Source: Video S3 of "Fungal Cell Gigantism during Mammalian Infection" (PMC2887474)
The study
The authors isolate unusually large cells of the yeast Cryptococcus neoformans, a fungal pathogen with a polysaccharide capsule around its cell body, from the lungs of infected mice. They define giant cells as those more than 30 µm across, capsule included, and examine their structure, growth, DNA content and interaction with the host.

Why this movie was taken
It is one of several recordings of live giant cells outside the host. Cells were taken from mouse lungs about four weeks after infection, placed on Sabouraud agar and kept at 30°C for about 18 h; the growing colonies were then watched under a light microscope. The strain is not stated for this movie; most of the work used wild-type H99. Single panel, transmitted light, no fluorescent marker or stain mentioned. A camcorder continuously filmed the live microscope image on a computer screen, so resolution is limited. No clock or scale bar is printed; the frame interval is not given.

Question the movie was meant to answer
Do giant cells bud on agar, and if so, how does a bud behave relative to the mother cell and its capsule, and over what time?

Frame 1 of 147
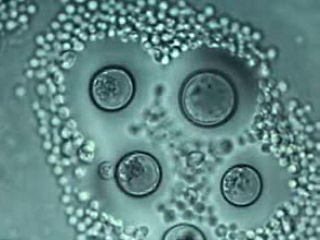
Giant *Cryptococcus* cells that grew in a mouse lung are now on rich agar, and at least one appears to be budding. Each has a large round body inside a wall seen as a heavy dark rim, with granular cytoplasm and clearer regions that are probably vacuole. The capsule, a highly hydrated polysaccharide gel, is almost invisible in transmitted light. Its presence is inferred from the wide cell-free halo around each giant cell, where the crowd of ordinary-sized yeast stops short as if held off by the gel. Those small cells are probably largely progeny from the 18 h of growth, though normal-sized yeast carried over from the lung could contribute.

In budding yeasts, secretion and wall synthesis are focused at one site, the nucleus divides, and a septum closes the neck before the daughter separates. Here the daughter must also cross its mother's capsule, and the movie probes how and how fast it does so.

One giant cell carries a small granular body against its wall, about 40% of its diameter and well inside the halo. This is most likely a well-grown bud, and the mother's granular cytoplasm lies toward that side. A single frame cannot show whether the two are still joined.

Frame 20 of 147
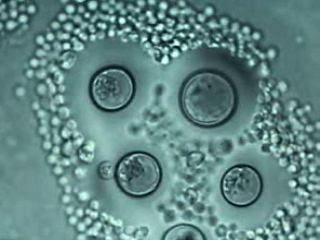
The bud stays against its giant mother's wall and keeps its size, but it seems to edge outward very slightly, by under 2% of its own diameter relative to her. The surrounding yeast do not press further into the halo. So small a change fits a daughter still joined at the neck, but a separated daughter lodged in stiff capsule gel could look the same, so attachment remains unresolved. With no known frame interval the movement cannot be turned into a rate; the stretch may simply be short compared with a budding cycle, which takes about 1.3 hours per daughter in ordinary *Cryptococcus* in Sabouraud medium [PMC7957021].

The giant cells' outlines stay fixed and their contents hardly change; the few dark specks in the largest cell keep their places. The bud's own granules change a little more, which suggests mobile contents, but Brownian motion or a slight rotation could produce that and it does not show active transport from the mother.

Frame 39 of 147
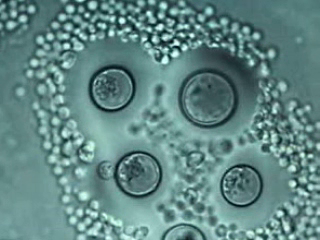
The bud is creeping outward from its giant mother without growing wider. Over this interval its outer edge and its centre both move away from her by about 2% of its diameter, continuing the same slow drift, while the mother and the neighbouring giant cells stay put, so drift of the whole field does not explain it. The bud's inner side still lies close to the mother's wall, with no clear gap. Movement at constant width speaks against even enlargement by new wall and membrane; it fits better with a daughter being pushed or tilted outward as the neck stretches or loosens, though growth limited to the hidden neck side is not excluded.

Granules inside the bud have also rearranged a little, suggesting mobile contents, though a small rotation or focus change could look similar. The small yeast still stop at the same halo edge, so the capsule presumably still holds its boundary.

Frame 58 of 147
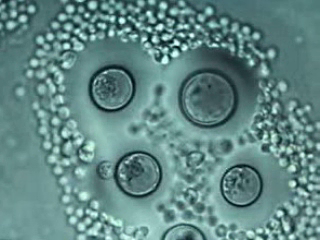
The bud has not grown measurably, but its slow outward creep continues. Its width is unchanged, while its distance from the mother increases by about another 1% of its diameter, a little more slowly than before. Its inner side still lies close to the mother's wall with no clear gap. A steady small movement at constant size fits a weak outward push on a daughter that is still held, either by a stretching neck or by capsule gel that gives way slowly; the movie does not show which.

The granules inside the bud keep changing their arrangement a little, so its contents probably remain fluid. Thermal motion could account for that, and it does not show that material is arriving from the mother. Her granular cytoplasm still lies toward the bud, and the surrounding yeast still stop at the same boundary, with no sign that the capsule has yielded.

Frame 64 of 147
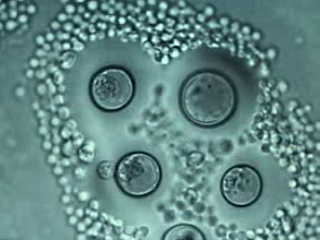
The bud and its giant mother show no change to the eye over this short interval, yet the outward creep probably goes on. The bud keeps its width and its place beside the mother's wall, opens no clear gap, and lies farther from her by slightly under 1% of its diameter. Over the movie so far that adds up to about 4% of its diameter at constant width. The daughter is therefore not quite at rest: something pushes or lets it slip outward slowly while it is still held. This still cannot tell an attached bud from a detached one pinned in capsule gel. The neighbouring yeast stop at the same halo edge.

The mother's granular cytoplasm keeps its overall arrangement on the bud's side of the cell, with clearer space, probably vacuole, on the far side. No stream of granules moves toward the bud, though the secretory vesicles that would feed its growth are too small to see at this resolution.

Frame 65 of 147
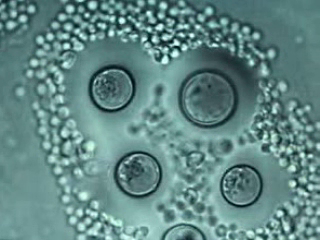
The daughter abruptly leaves its giant mother. After edging outward very slowly against her wall, it moves by most of its own diameter within one frame step, opening a clear gap and reaching the small yeast at the halo edge. The mother stays in place, while the larger neighbour at the halo edge and a few small yeast are displaced or change appearance, as if pushed. The shading in the halo beside the bud's former place lightens in the same step, which may reflect capsule gel being disturbed as the daughter leaves. The daughter's outline is blurred, from fast motion, a focus change or video blending.

Growth could not carry an intact cell this far in one step, so this is mechanical release. Probably the last septal wall link gave way and stress stored in the deformed capsule, or between the two pressurised walls, drove the daughter outward. A daughter already detached but trapped until the gel yielded could also jump like this; the slow creep beforehand fits either. The mother shows no visible leakage or collapse, suggesting that her wall at the bud site is sealed.

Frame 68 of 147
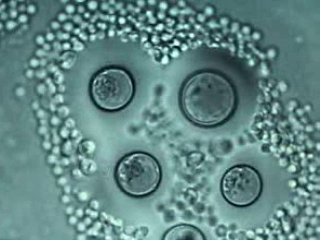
The freed daughter has nearly stopped at the outer edge of its mother's capsule. It does not recoil after the jump, and it now lies against the neighbouring cells with a gap of roughly one daughter diameter between it and the mother. The similar-sized cell that sat at the halo edge has been pushed along that edge by nearly half its own diameter, and several small yeast behind it have shifted outward by less. At this scale viscous drag stops a cell almost as soon as the force ends, so a large jump followed by near rest fits most of the stored stress being spent at once, partly by displacing the crowd, which may also have helped stop the daughter.

The daughter's outline is sharp again and its contents granular, so it came through the release intact and the earlier blur was probably motion or video blending. The mother keeps her size and cytoplasmic arrangement, further evidence against a wall breach. No open channel is visible behind the daughter. The lighter shading beside its former place has begun to darken again, perhaps as disturbed gel relaxes, but the capsule is too transparent to show whether it tore or closed.

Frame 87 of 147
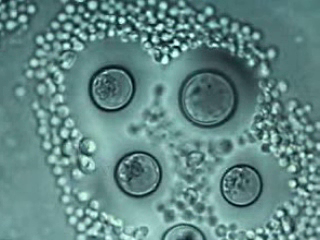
After its jump the daughter creeps on and settles at the outer edge of its mother's capsule. It moves by about a tenth of its diameter, mostly in the first dozen frames, partly outward and partly along the halo edge, so the gap to the mother's wall widens slightly. The similar-sized neighbour moves along with it by a smaller amount. A fast jump followed by slow, fading creep in much the same direction is what a soft gel and a packed crowd would do as leftover stress relaxes; there is no recoil toward the mother. The shading beside the daughter's former place partly returns over the same period, which would fit local gel relaxation, though optics alone could change it.

The bright and dark patches inside the daughter and its neighbour change as they settle. Mobile contents, slight rotation or a focus change could each explain this. The neighbour might be an earlier daughter, but its origin is not clear here.

The mother keeps her size, and her granular cytoplasm still lies toward the side the bud left. No new bud is visible on her wall. The small yeast have not entered the vacated space, so the capsule probably still excludes them there.

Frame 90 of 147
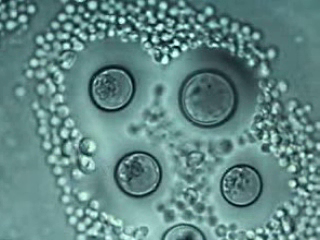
The daughter shows no visible movement over these three steps at the outer edge of its mother's capsule, beside the similar-sized neighbour, and the gap to the mother's wall neither widens nor closes. Its release took a single frame step, so most of the stored stress is evidently spent, and the daughter is now held by gel, drag and surrounding cells. The interval is too short to say whether the slow settling that followed the jump has ended. The slight flicker in its granular contents is too small to count as internal movement.

The giant mother also shows no visible change: her outline is intact, her granular cytoplasm keeps its place, and no new bud stands out from her wall. This interval is also too short to say whether she will bud again from the same site. The small yeast still stop at the halo edge, consistent with a capsule that keeps its boundary after the daughter's passage.

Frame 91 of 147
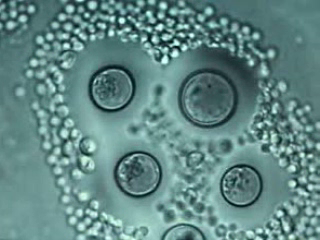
The daughter and its giant mother do not visibly change over this single step. The daughter keeps its place beside the similar-sized neighbour at the capsule's outer edge, with the same gap to the mother's wall. A step as short as this was enough for the release itself, so the stillness shows that no second rapid movement is under way, but it is far too brief to test for slow settling, renewed budding or growth.

The bright patches inside the daughter and its neighbour alter more than in most steps, but the empty agar and every other cell change at the same moment, so this is a refresh of the recording and gives no evidence of organelle movement. The mother's granular cytoplasm stays on the side the daughter left and her wall remains smooth. If she is preparing another bud there, it has not yet become a visible bulge.

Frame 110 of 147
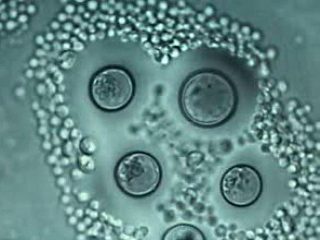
The daughter continues to settle very slowly at the outer edge of its mother's capsule, and the system shows no new step in budding. It keeps its contact with the similar-sized neighbour and shifts over this interval by only a few percent of its diameter, along the halo edge and slightly away from the mother. About 45 frames after a jump that took one, the creep is much slower than just after release. Fast release followed by fading creep fits a gel and a crowd that relax as the last stress leaves them. Because the residual movement is not toward the mother, it also argues against capsule gel drawing the daughter back inward, at least over this time.

The mother's wall stays smooth where the daughter left, with no visible new bud, and her granular cytoplasm still lies on that side. Because the same arrangement persists long after the daughter has gone, it is weak evidence for cytoplasm being directed toward a bud; it may simply be where a large vacuole leaves room. Granules in the giant cells change only subtly, and the small yeast still stay out of the halo.

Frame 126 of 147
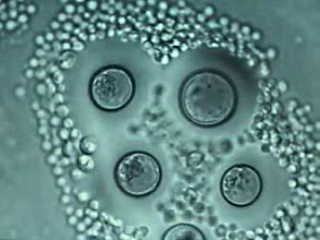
The released daughter has almost stopped, about 60 frames after a separation that took one. It still sits against its similar-sized neighbour at the capsule's outer edge, moving by no more than about 2% of its diameter over this interval, so any remaining push or pull is nearly balanced by the gel and the surrounding cells.

The mother shows no second bud. Her wall is smooth where the daughter left, and her size is unchanged, so the scar there is evidently holding her turgor. In ordinary *Cryptococcus* successive daughters come from the same wall region [PMC7957021], so she may not need a new site, and in titan cells the nucleus moves into the bud only after it has formed [PMC2887476], so a finished nuclear division is not needed before a bulge appears. Its absence may simply mean that the next cycle takes longer than this recording has run. The granules in her cytoplasm and the bright patches in the daughter change too little to show directed transport. The small yeast have not moved into the space the daughter crossed, consistent with capsule gel still filling it.

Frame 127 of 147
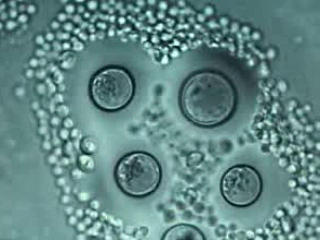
The daughter and its giant mother show no visible change over this single step. The daughter still rests beside its similar-sized neighbour at the capsule's outer edge, with the same gap to the mother's wall, so nothing resembling the earlier one-step release has happened again. The brightness inside the two cells and the mother's granules alters without any movement of outlines, and because the empty agar and the other cells alter at the same moment, this is a recording effect and says nothing about cytoplasmic motion.

The mother's granules stay within the same region and her wall carries no bulge. The blurred small yeast between the giant cells also hold their places; they probably lie above or below the focal plane, where neighbouring capsules leave room, and their stillness suggests that no capsule is visibly swelling or yielding there.

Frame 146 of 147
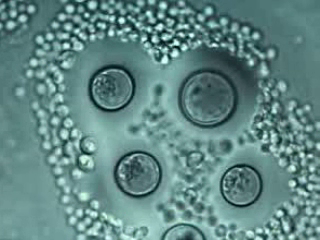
The released daughter and its giant mother end the recording almost at rest, about 80 frames after a separation that took one. The daughter still lies against its similar-sized neighbour at the capsule's outer edge, and its distance from the mother's wall has not measurably changed in this interval. The mother keeps a smooth outline and her size, and shows no second bud. Her granules keep to the same region, with changes too small to show transport.

Taken together, the movie shows that a giant cell can shed a well-grown daughter on agar in three phases: a slow outward creep at constant size, one abrupt jump through the zone presumed to be capsule, and a fading settling of about a sixth of a diameter against the crowd. Stored stress in the gel or at the septum remains the likeliest cause, but neither was visible. The bud's emergence and growth were not recorded, and without a frame interval the jump can be called fast only relative to the slow movement around it. The small yeast still stay out of the halo, so the capsule probably kept its boundary throughout.

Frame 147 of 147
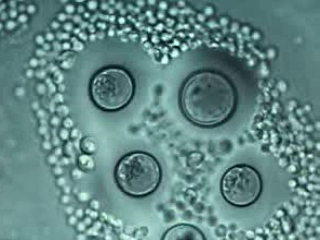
The daughter and its giant mother do not visibly change over this last step. The daughter stays against its similar-sized neighbour, the gap to the mother's wall holds, and she shows no new bulge. The largest giant cell also keeps its few dark specks in place. The system ends close to mechanical balance, which says nothing about whether the mother will bud again.

The daughter has reached the inner border of the yeast crowd but still bulges slightly into the cell-free halo. With the gel itself invisible, it may be fully outside the mother's capsule or still partly embedded in its outermost, probably looser, part. Partial embedding, or contact between its own capsule and its mother's, could help explain why it stays there.

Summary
Giant *Cryptococcus* cells from mouse lung remain intact on agar, each surrounded by a wide zone free of small yeast, presumably filled by transparent capsule gel. One giant cell begins with a granular, bud-like cell about 40% of its diameter against its wall. From frames 1 to 64 the bud creeps outward by about 4% of its own diameter without widening. Between frames 64 and 65 it abruptly moves outward by most of its own diameter, opens a clear gap and pushes a similar-sized neighbour along the halo edge by nearly half that cell's diameter. After frame 68 it settles by about another sixth of its diameter, ever more slowly, and is almost at rest by frame 147. Growth cannot explain so sudden a displacement. Release of stress stored at the septum or in deformed capsule is the likeliest cause, though neither structure is visible. The mother neither collapses nor visibly forms another bud, and small yeast do not enter the vacated space. Without a frame interval, these are frame counts, not durations.

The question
The movie answers the question partly. Frames 1–64 show a well-grown, probably attached bud beside a giant cell, and frames 65–68 show it separate, so budding on agar is strongly supported. Bud emergence and growth were not recorded, and the neck cannot be resolved. The daughter's main movement through the zone presumed to be capsule is one sudden step, preceded by slow creep and followed by slow settling at the outer border. Whether it fully left the gel, and whether the gel tore or closed behind it, cannot be seen. The study's companion recordings show that this is not a single oddity: other giant cells lose a daughter in one sudden step in Video S1 (frames 221–222) and begin to in Video S2 (frames 72–73). In Video S4, which shows this same field, another giant cell's daughter instead slides out gradually over roughly 60 frames, so a jump is common but not obligatory.

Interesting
First, a similar-sized cell already sits at the halo edge near the bud site in frame 1. It could be an earlier daughter, implying repeated budding at one site, as is known for ordinary *Cryptococcus* [PMC7957021]. Confidence is low, since it is already there throughout Video S4; longer lineage recordings with bud-scar staining would test this.

Second, the daughter is about twice the diameter of most surrounding yeast, yet far smaller than its mother. Titan cells are reported to give progeny of regular size [PMC5959073], so giant mothers may set a larger size at separation here, or the small cells may have different parentage. The size difference is clear, its cause is not; measuring daughters at separation against mother size, and following their later growth and DNA content, would help.

Third, the daughter does not recoil, the neighbour stays displaced, and both creep on slowly after the jump (frames 68–147). The halo shading beside the bud's former place lightens at the release and partly darkens again. The capsule and crowd may yield and relax instead of springing back. Confidence is high for the displacement and creep, low for the mechanism and for reading the shading as gel. The same bud held its distance from the mother through the last hundred or so frames of Video S4, which appears to be the earlier recording, so the creep may mark loosening before release. High-speed imaging with labelled capsule antibody, comparing enzyme-thinned capsules, could separate gel stress from septal rupture.

